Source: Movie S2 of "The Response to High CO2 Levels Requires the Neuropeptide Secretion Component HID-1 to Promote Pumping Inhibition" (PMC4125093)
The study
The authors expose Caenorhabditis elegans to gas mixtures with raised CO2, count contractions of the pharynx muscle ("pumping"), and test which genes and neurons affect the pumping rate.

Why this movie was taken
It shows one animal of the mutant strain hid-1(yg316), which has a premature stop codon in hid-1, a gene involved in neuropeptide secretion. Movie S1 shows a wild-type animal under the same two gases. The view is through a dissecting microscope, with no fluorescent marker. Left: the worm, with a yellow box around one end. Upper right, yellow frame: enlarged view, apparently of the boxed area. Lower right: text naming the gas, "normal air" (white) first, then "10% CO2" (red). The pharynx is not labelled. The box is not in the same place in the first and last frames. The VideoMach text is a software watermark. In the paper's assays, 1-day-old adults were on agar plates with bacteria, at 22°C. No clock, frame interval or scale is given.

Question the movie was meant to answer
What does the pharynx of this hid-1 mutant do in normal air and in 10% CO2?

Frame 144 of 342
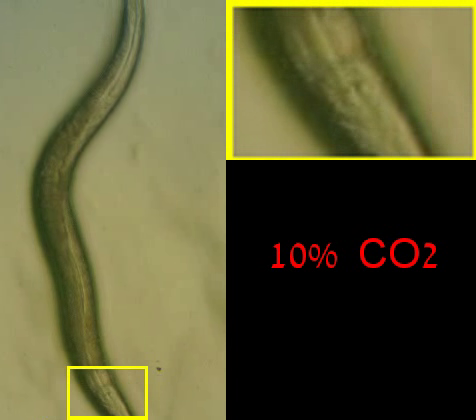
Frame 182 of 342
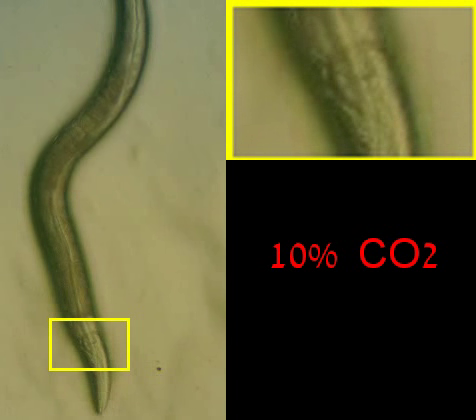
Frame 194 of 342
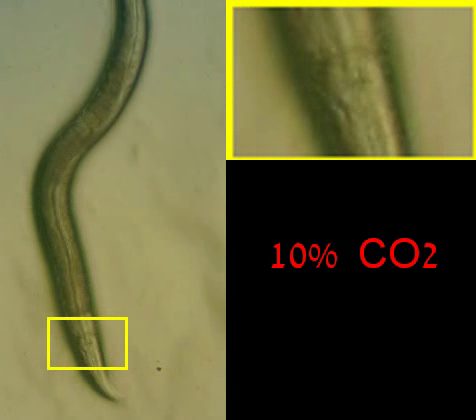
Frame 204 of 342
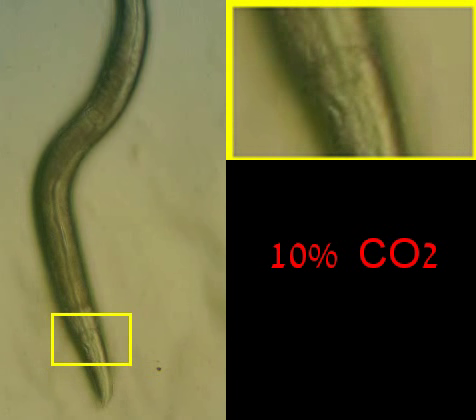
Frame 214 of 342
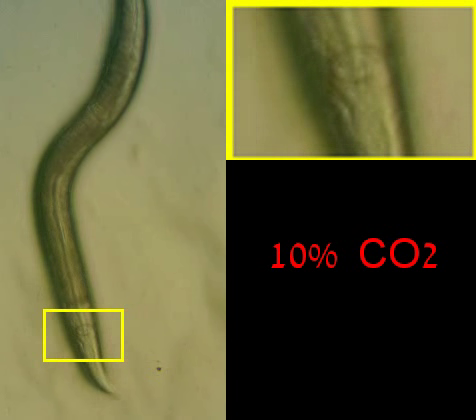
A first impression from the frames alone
The grinder keeps moving under 10% CO2 while its neighbours stay nearly still. Seen: in steadier stretches (134-143, 185-241, 284-299, 318-323) the presumed grinder changes between fork, bar and compact spot. It shifts back and forth along the body while the boundary and nearby fold change much less. Established: bulb muscle turns the grinder plates at each pump. Inference: the mutant's feeding muscle very probably stays active in CO2. That would fit a CO2 effect on pumping that needs HID-1-dependent secretion. One animal shows neither a rate nor a need for HID-1, and slowing remains possible.

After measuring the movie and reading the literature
Mutant worm keeps chewing in high carbon dioxide
In the one mutant animal filmed, a worm lacking the hid-1 gene, the throat "grinder" keeps moving in 10% carbon dioxide, while the same spot in the one normal worm filmed becomes almost still; the source paper made the movie to show this.

C. elegans feeds by contracting its pharynx; the terminal bulb turns hard grinder plates with each stroke (established). The first reader said that in a hid-1 mutant under 10% CO2 the grinder keeps moving while its surroundings hold nearly still, and inferred continued pumping.

First, what went against this. In normal air, where the worm should pump, my test picked out the grinder in 0 of 4 windows. The air clips are short and the head is moving, so this is a failed positive control: the movie cannot compare air with CO2 or show slowing. In the mutant, 2 of 15 CO2 windows also fail, and in 138-143 the motion is not more reversing than background.

The observation still holds. In 13 of 15 CO2 windows of this one mutant animal, after alignment, the strongest change is at the grinder position and at least 1.5 times any other worm patch. In three longer windows, two overlapping, the mark reverses back and forth: successive differences over variance are 1.75-2.19 against 0.66-0.88 elsewhere, and kymographs show it jumping below a steady boundary. It is visible by eye. Re-compression jumps and near-duplicate frames exist; excluding the jumps leaves the peak.

The one wild-type animal passes in 1 of 9 CO2 windows. Its spot moves at 162-167, about 8-9 s after the label by the burned-in clock, then is nearly still at 168-190: peak change 2.9-3.1, against 5.0-9.8 in the mutant windows. Three later windows register poorly and cannot decide.

Seen: local, reversing motion of the mark in one animal. Inferred: the mark is the grinder and the motion is pumping that CO2 has only partly suppressed. Rolling or focus shifts give slow drift, as the wild type shows at 191-194. Untested here: rate, slowing, and whether HID-1 loss is the cause. S1 runs at about 6 frames per second and S2 shows no clock, so normal pumping would be aliased.

The paper answers these. It cites Movie S2 for mutants that do not stop pumping. Fig 3 shows about 85 pumps per minute in 10% CO2 against nearly none in wild type, with three alleles and rescue; Fig 4 places the requirement in BAG neurons, and the discussion calls the rescue partial. All four figures and four supplements were viewed. Grinder motion is a standard readout of pumping (PMC9462848). The finding is real, rightly interpreted, and the intended message of the movie; interest is low.

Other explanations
Compression, sharpening or box-shift artefact: about 3%; keyframe jumps removed in a check and box motion by registration; other worm patches stay lower. Body rolling or focus change: about 3%; gives slow drift as in S1 181-196 (lag-1 0.91) whereas the S2 mark has lag-1 -0.12 to 0.02; it may contribute in weaker windows such as 138-143. Head foraging pulling the pharynx: about 1%; would move boundary and fold too. Late gas arrival: label-to-gas timing is not verifiable in S2; motion persists to 318-322, about 200 frames after the label, so a brief delay is unlikely if S2's frame rate resembles S1's (inference). Wild type also still moving: not seen at 168-190, but S1 207-212, 312-318 and 322-331 register poorly (0.84-0.89) and cannot decide.

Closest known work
PMC4125093 (opened, source): same strain, gas, movie and conclusion, with rates and rescue; only a pixel description of the grinder is missing. PMC9462848 (opened at keyword passages): reading pumps from grinder motion is standard; unc-31, another secretion mutant, pumps at rates comparable to wild type with long pauses; no hid-1 CO2 result seen in the passages. PMC3115024 (opened by keyword): CO2-sensing neurons for avoidance; no match for pumping, pharyn or hid-1. PMC5094852 and PMC10522040 (not opened, abstracts): HID-1 in granule biology. Left as new: nothing of biological weight.

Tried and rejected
Long registrations of S2 137-157, S1 140-159 and S1 303-331: minimum correlations 0.08-0.38, not used; replaced by short windows. Air/CO2 comparison: air windows fail the test in both movies (0 of 4). Pump rate from reversals: no S2 clock and sampling may alias. S1 patch (58,137)/(58,133): is the boundary, slow rolling (lag-1 0.83-0.91). Amplitude over median alone: does not separate the genotypes well in S1 160-180 (3.1x), since that window mixes moving and still frames; and in short windows even quiet S1 ones reach 2.1-2.4x median, so ratio to the strongest other patch was used.

